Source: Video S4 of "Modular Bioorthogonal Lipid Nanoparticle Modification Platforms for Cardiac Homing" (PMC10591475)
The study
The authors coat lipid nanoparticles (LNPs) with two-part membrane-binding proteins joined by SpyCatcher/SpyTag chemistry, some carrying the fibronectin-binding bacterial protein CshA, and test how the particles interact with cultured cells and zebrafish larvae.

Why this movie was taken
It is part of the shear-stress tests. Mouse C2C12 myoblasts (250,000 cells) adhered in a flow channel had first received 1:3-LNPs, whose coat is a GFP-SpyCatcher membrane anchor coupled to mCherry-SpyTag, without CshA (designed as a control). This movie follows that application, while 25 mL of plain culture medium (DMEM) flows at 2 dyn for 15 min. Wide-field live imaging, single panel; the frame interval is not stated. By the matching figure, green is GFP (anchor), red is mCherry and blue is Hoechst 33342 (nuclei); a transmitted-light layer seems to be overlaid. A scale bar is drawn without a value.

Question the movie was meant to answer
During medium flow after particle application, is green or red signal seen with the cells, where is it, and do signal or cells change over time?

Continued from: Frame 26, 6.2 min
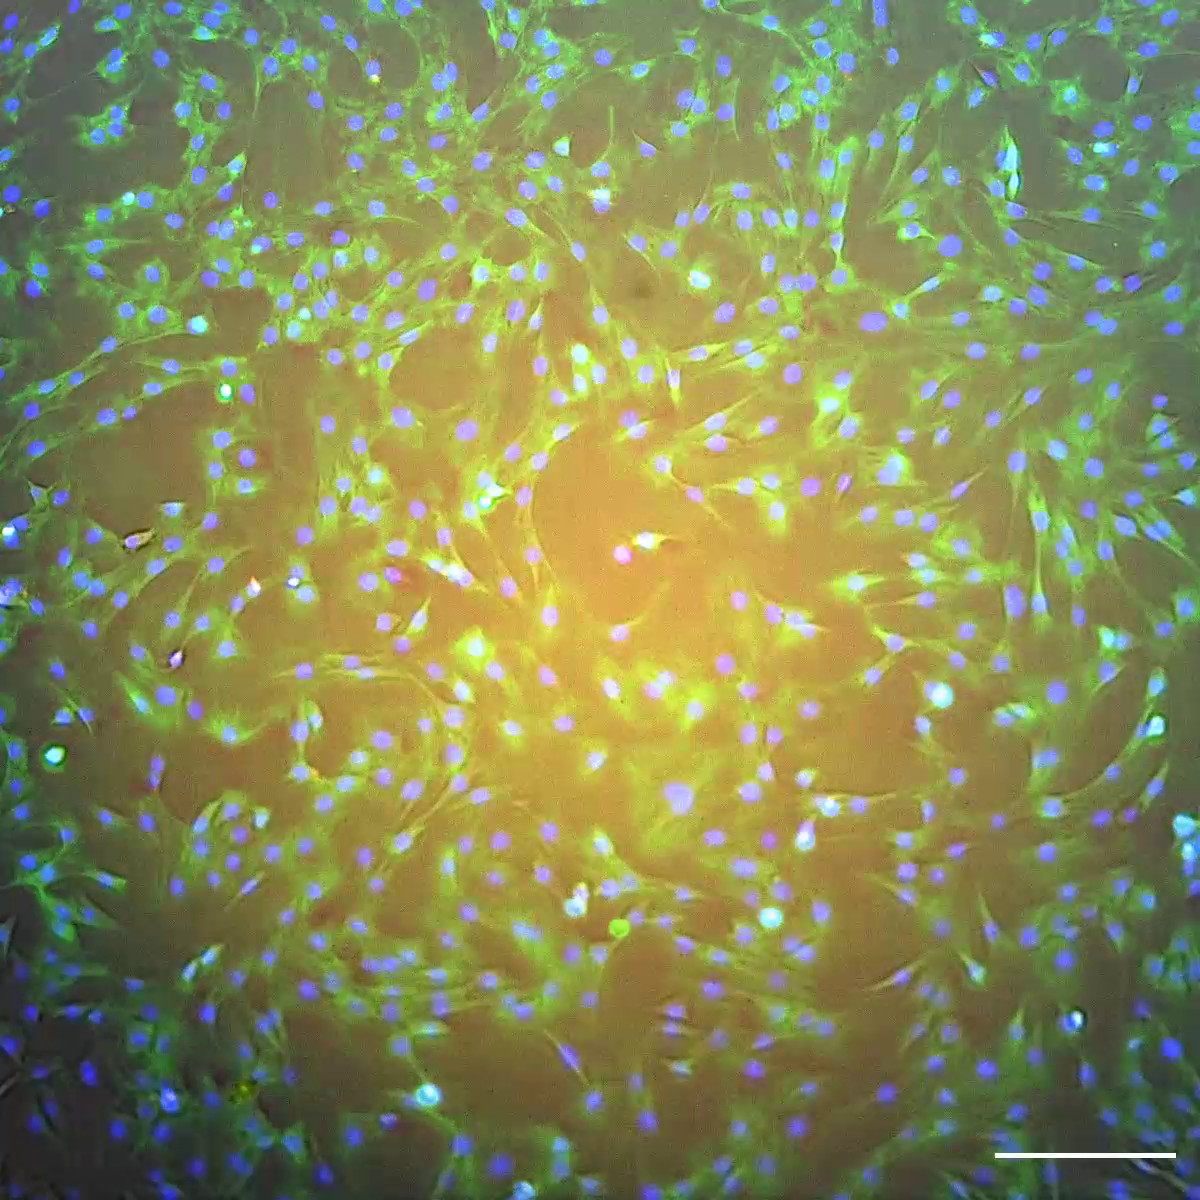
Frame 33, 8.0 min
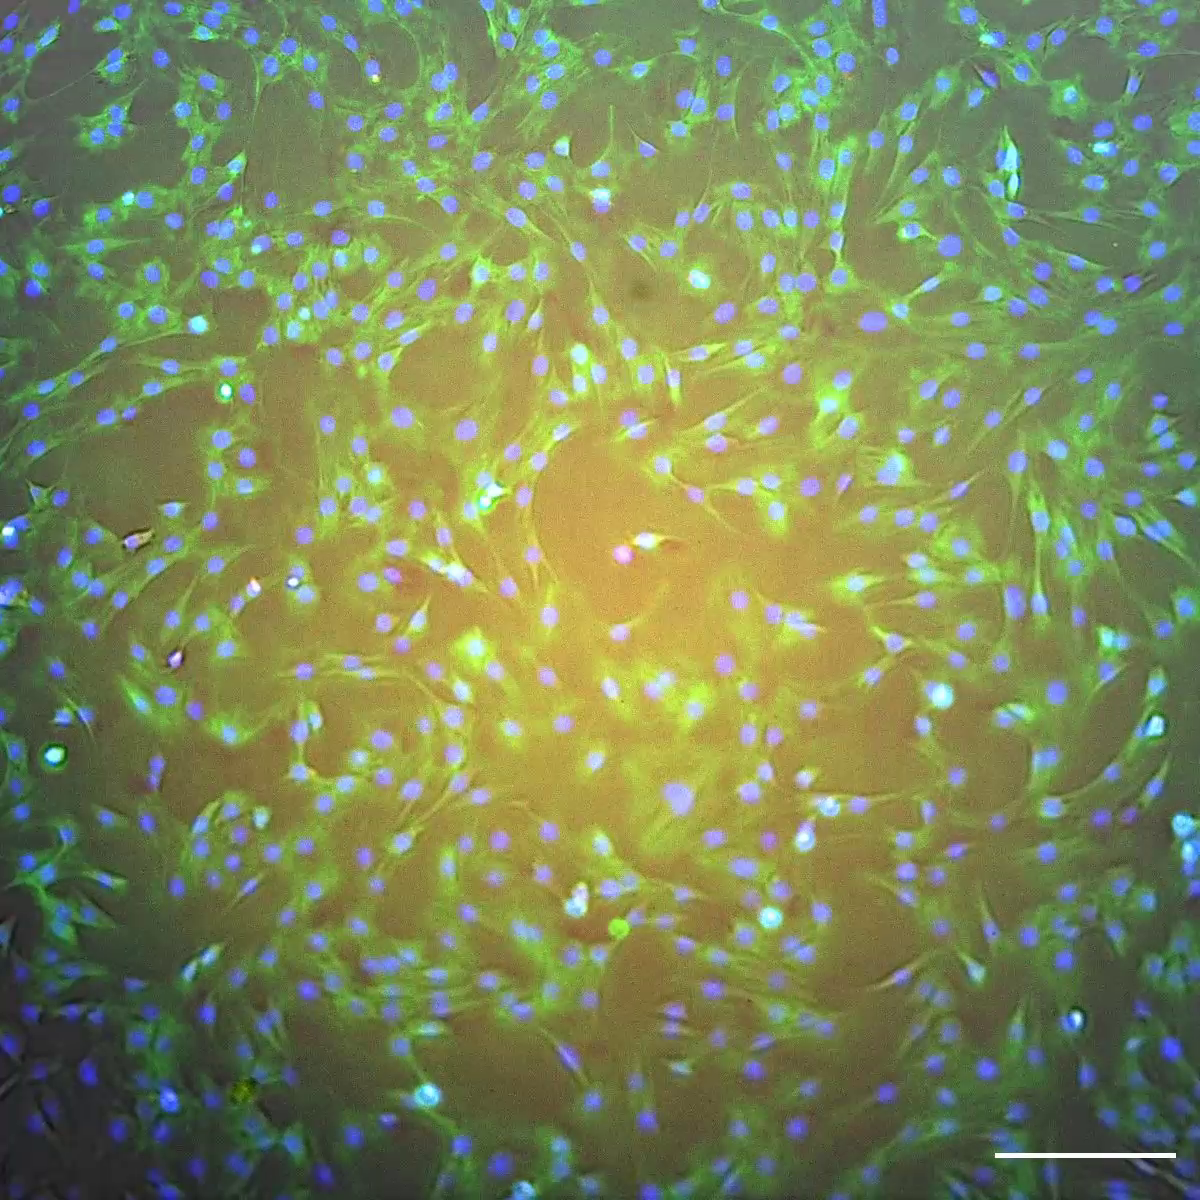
The C2C12 layer again withstands the flow unchanged: cells on the gap margins keep their processes, the giant cell stays spread, and the small bright cell beside the central gap neither rounds further nor detaches. This strengthens the focal-shift reading over slow loss of adhesion. Even an isolated spindle cell and its close neighbour inside the gap, with little support from other cells, hold their positions, so their own grip on the substrate is probably enough at this shear.

The mCherry-channel haze recovers slightly after 6.2 min, then falls by 8.0 min over gaps and cells together. As it falls, most central cells show no mCherry pattern left behind, which argues against general coat binding masked by haze. The neighbour's rounded, Hoechst-stained body in the gap keeps extra mCherry-channel signal, but it lies near the haze peak and could be a compact or dying cell. The GFP-channel signal dims modestly with the haze yet stays in the same cells, so anchor loss is not shown.

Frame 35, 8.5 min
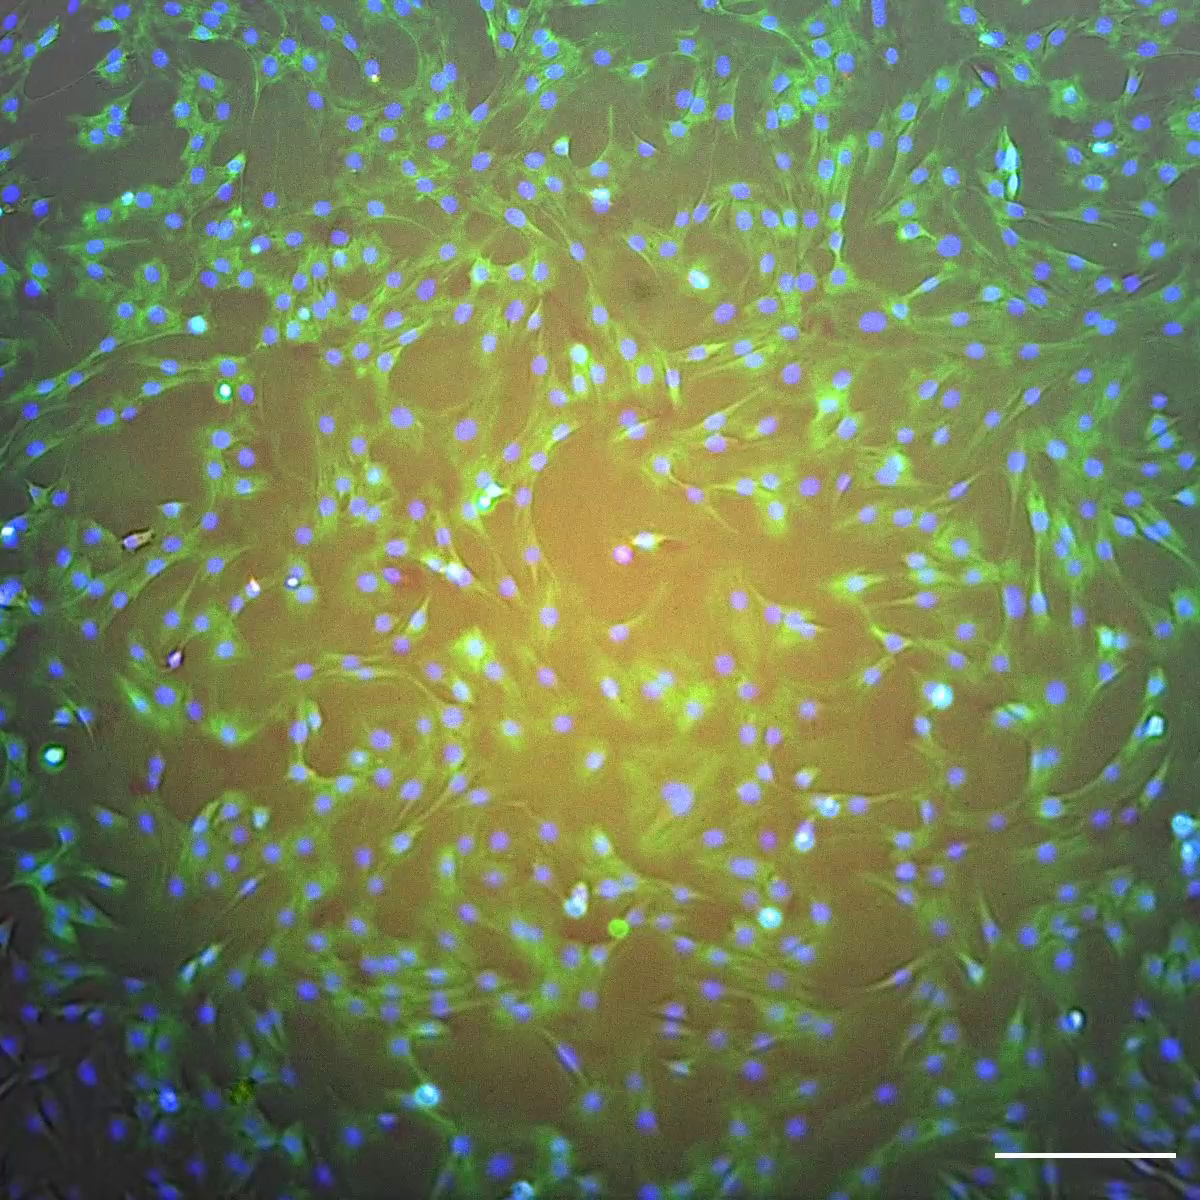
The C2C12 layer shows no visible biological change over this half minute: the isolated pair in the central gap, the giant cell and the small bright rounded cells all hold their places, and the cells bordering the gaps keep their processes. Adhesion therefore still balances the drag, though so short an interval says little about slow crawling or retraction.

The mCherry-channel haze dips further, to its lowest level so far, over cells and bare floor together. Because the empty floor dims as much as the myoblasts, this does not indicate coat leaving the cells. The GFP-channel background dips with it, but the signal keeps the same pattern along bodies and processes, so its source is not being stripped within this interval. This still fits either retained anchor or autofluorescence. The rounded body in the central gap keeps its extra mCherry-channel signal as the haze eases, making local signal in or on that one cell somewhat more likely than overlying haze, but a dying cell that autofluoresces or traps protein nonspecifically could explain it.

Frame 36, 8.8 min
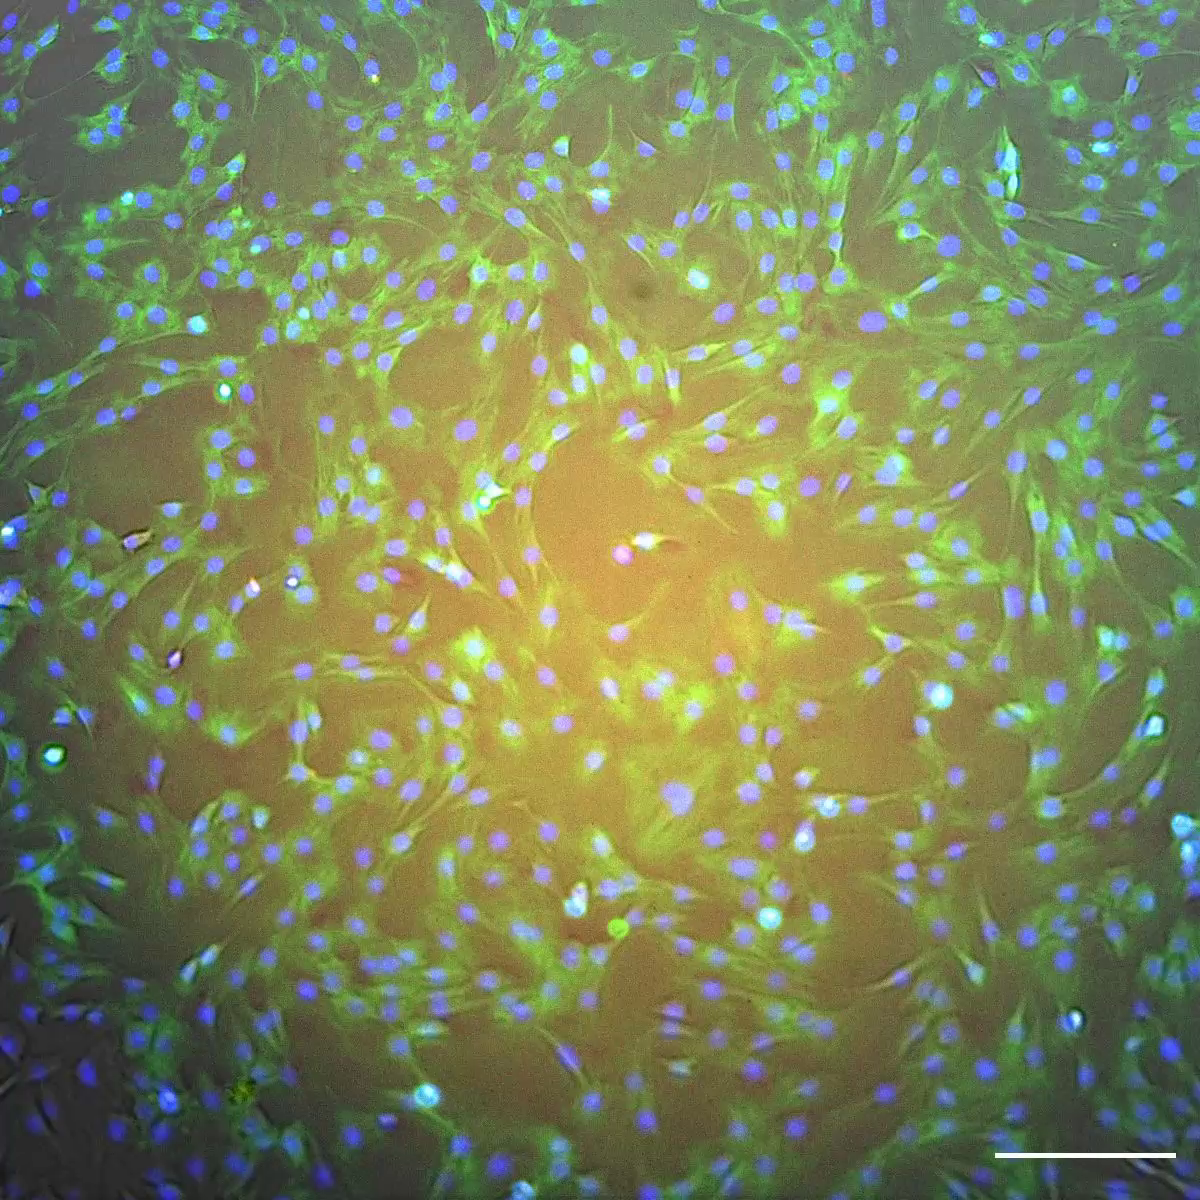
The C2C12 layer again holds steady: the isolated pair in the central gap, the cells along its margin and the giant cell keep their shapes and positions, so adhesion still balances the shear with no visible retraction.

The GFP-channel signal and the mCherry-channel haze brighten together slightly, over cells and bare floor alike. That reverses the recent dip within its earlier range and leaves the contrast between cells and floor unchanged, so the myoblasts are not shown to be gaining particles. GFP-channel signal lies along elongated cells and across the giant cell's spread cytoplasm, but discrete puncta cannot be made out. That does not argue for diffuse anchor over particles gathered in endosomes: the layer has drifted well out of the focus that showed grain at the start, so small vesicles would now blur into a smooth glow. Membrane anchor, vesicles and autofluorescent cytoplasm all remain possible.

The rounded body in the gap keeps its extra mCherry-channel signal, but it remains an exception, with no comparable pattern across its neighbours.

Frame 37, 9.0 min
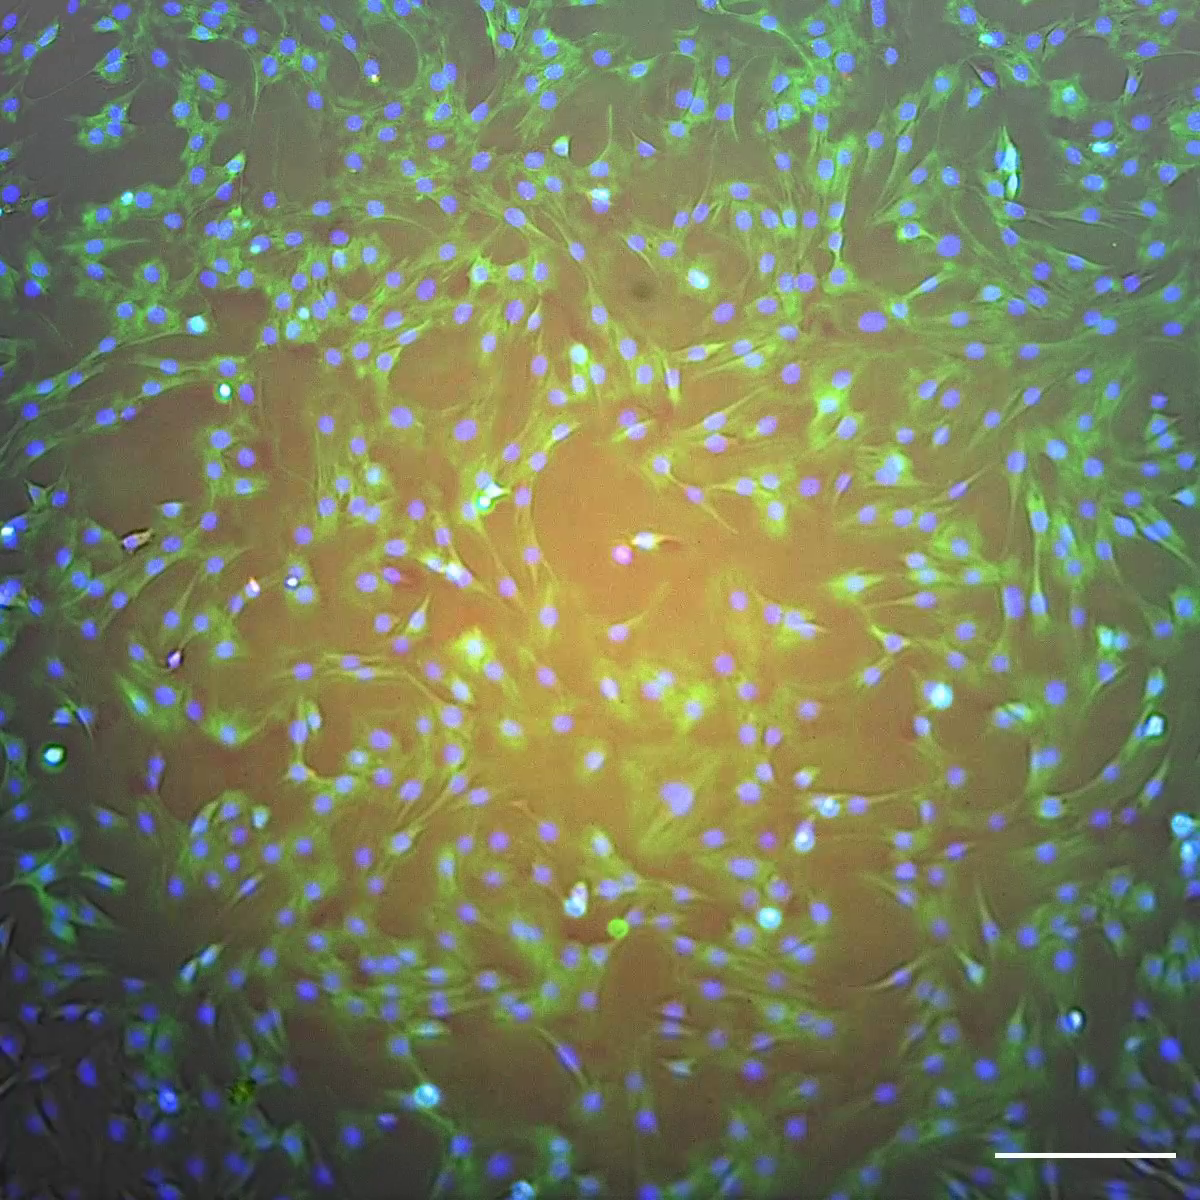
The C2C12 layer does not visibly change over this quarter minute. The cells around the lower-left gaps keep their processes and contacts, and the small rounded cells among them stay attached, so adhesion still balances the drag. The speckled deposit there also stays put, though blurred with its surroundings, so it is probably stuck to cells or floor and is not drifting in the medium. GFP-channel background and mCherry-channel haze fall together over cells and bare floor, with the GFP pattern in the cells unchanged, and so show neither binding nor release of particles.

One qualification to my first note, that GFP-channel signal follows almost every cell: myoblasts in the far lower-left corner have clear Hoechst-stained nuclei but almost no GFP-channel signal. The background is darkest there too, so weak excitation at the field edge, together with a display cut-off that blackens dim signal, probably explains this better than cells lacking anchor. GFP-channel brightness therefore cannot be compared between regions as a measure of particle load.

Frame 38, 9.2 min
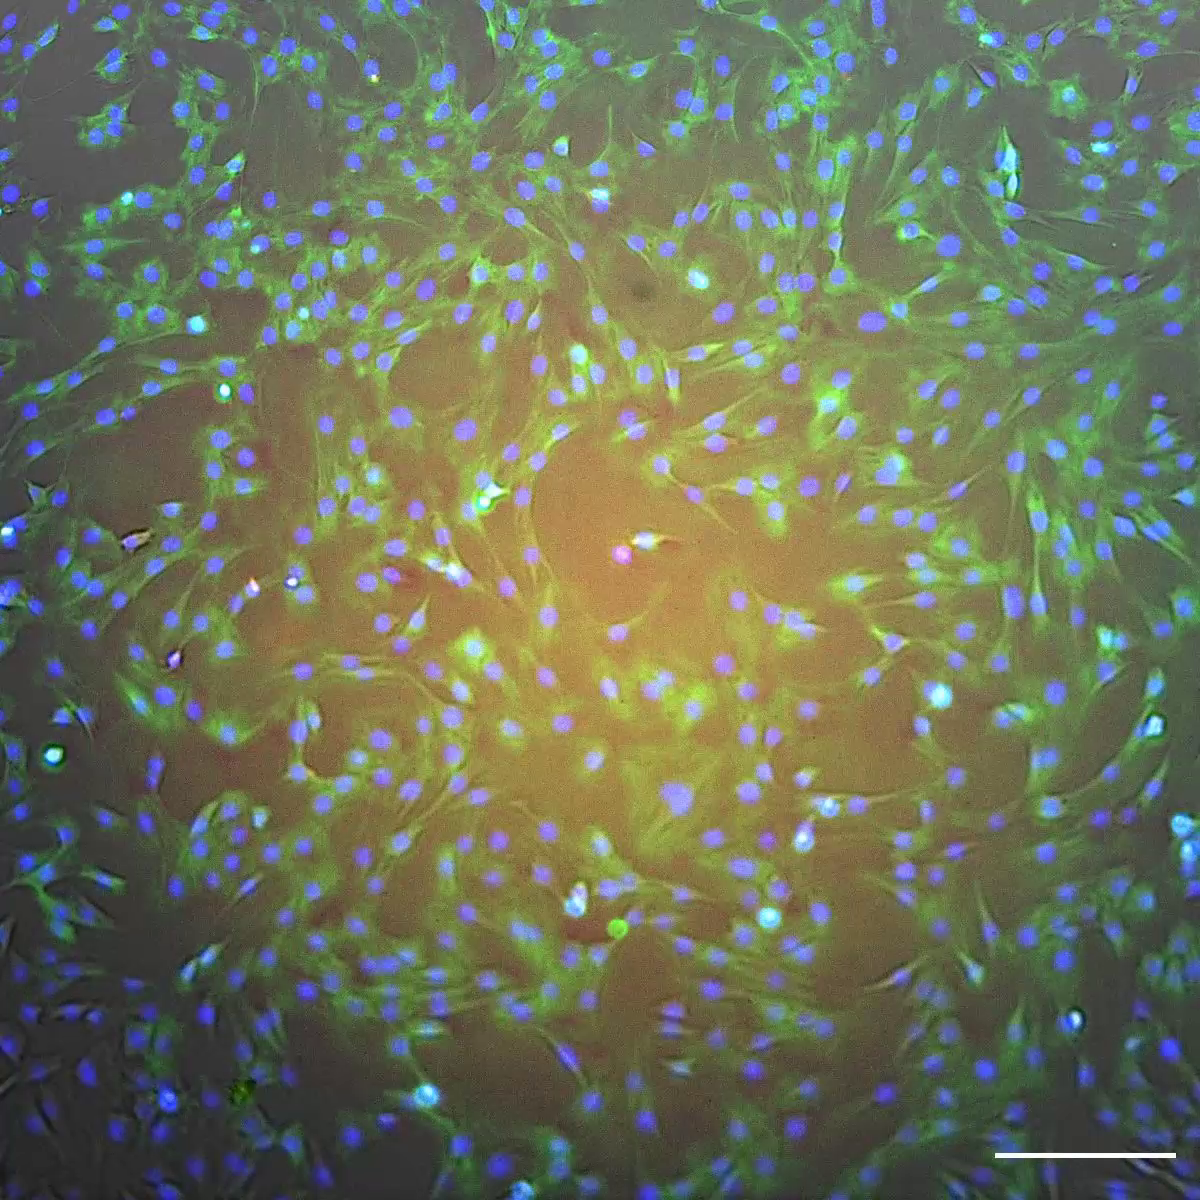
The C2C12 layer does not visibly change over this quarter minute. The isolated pair in the central gap, the thin curved process along the gap's lower edge and the giant cell all keep their shape, so even slender extensions over bare floor still resist the drag. The mCherry-channel haze and the GFP-channel background both fall to their lowest levels yet, but over cells and gaps by similar amounts. Coat released from myoblasts would dim them relative to the floor, and that contrast is almost unchanged, so no release is shown.

The GFP-channel signal keeps its pattern, including differences between close neighbours. Below the central gap, a few cells stay brighter around the nucleus than flatter cells beside them, and field illumination should vary little over that distance. Thicker cell bodies probably put more fluorescent material in the light path, whether anchor or autofluorescence; greater particle load in those cells is possible but not shown. The rounded body in the gap keeps its extra mCherry-channel signal, still without a general counterpart in nearby myoblasts.

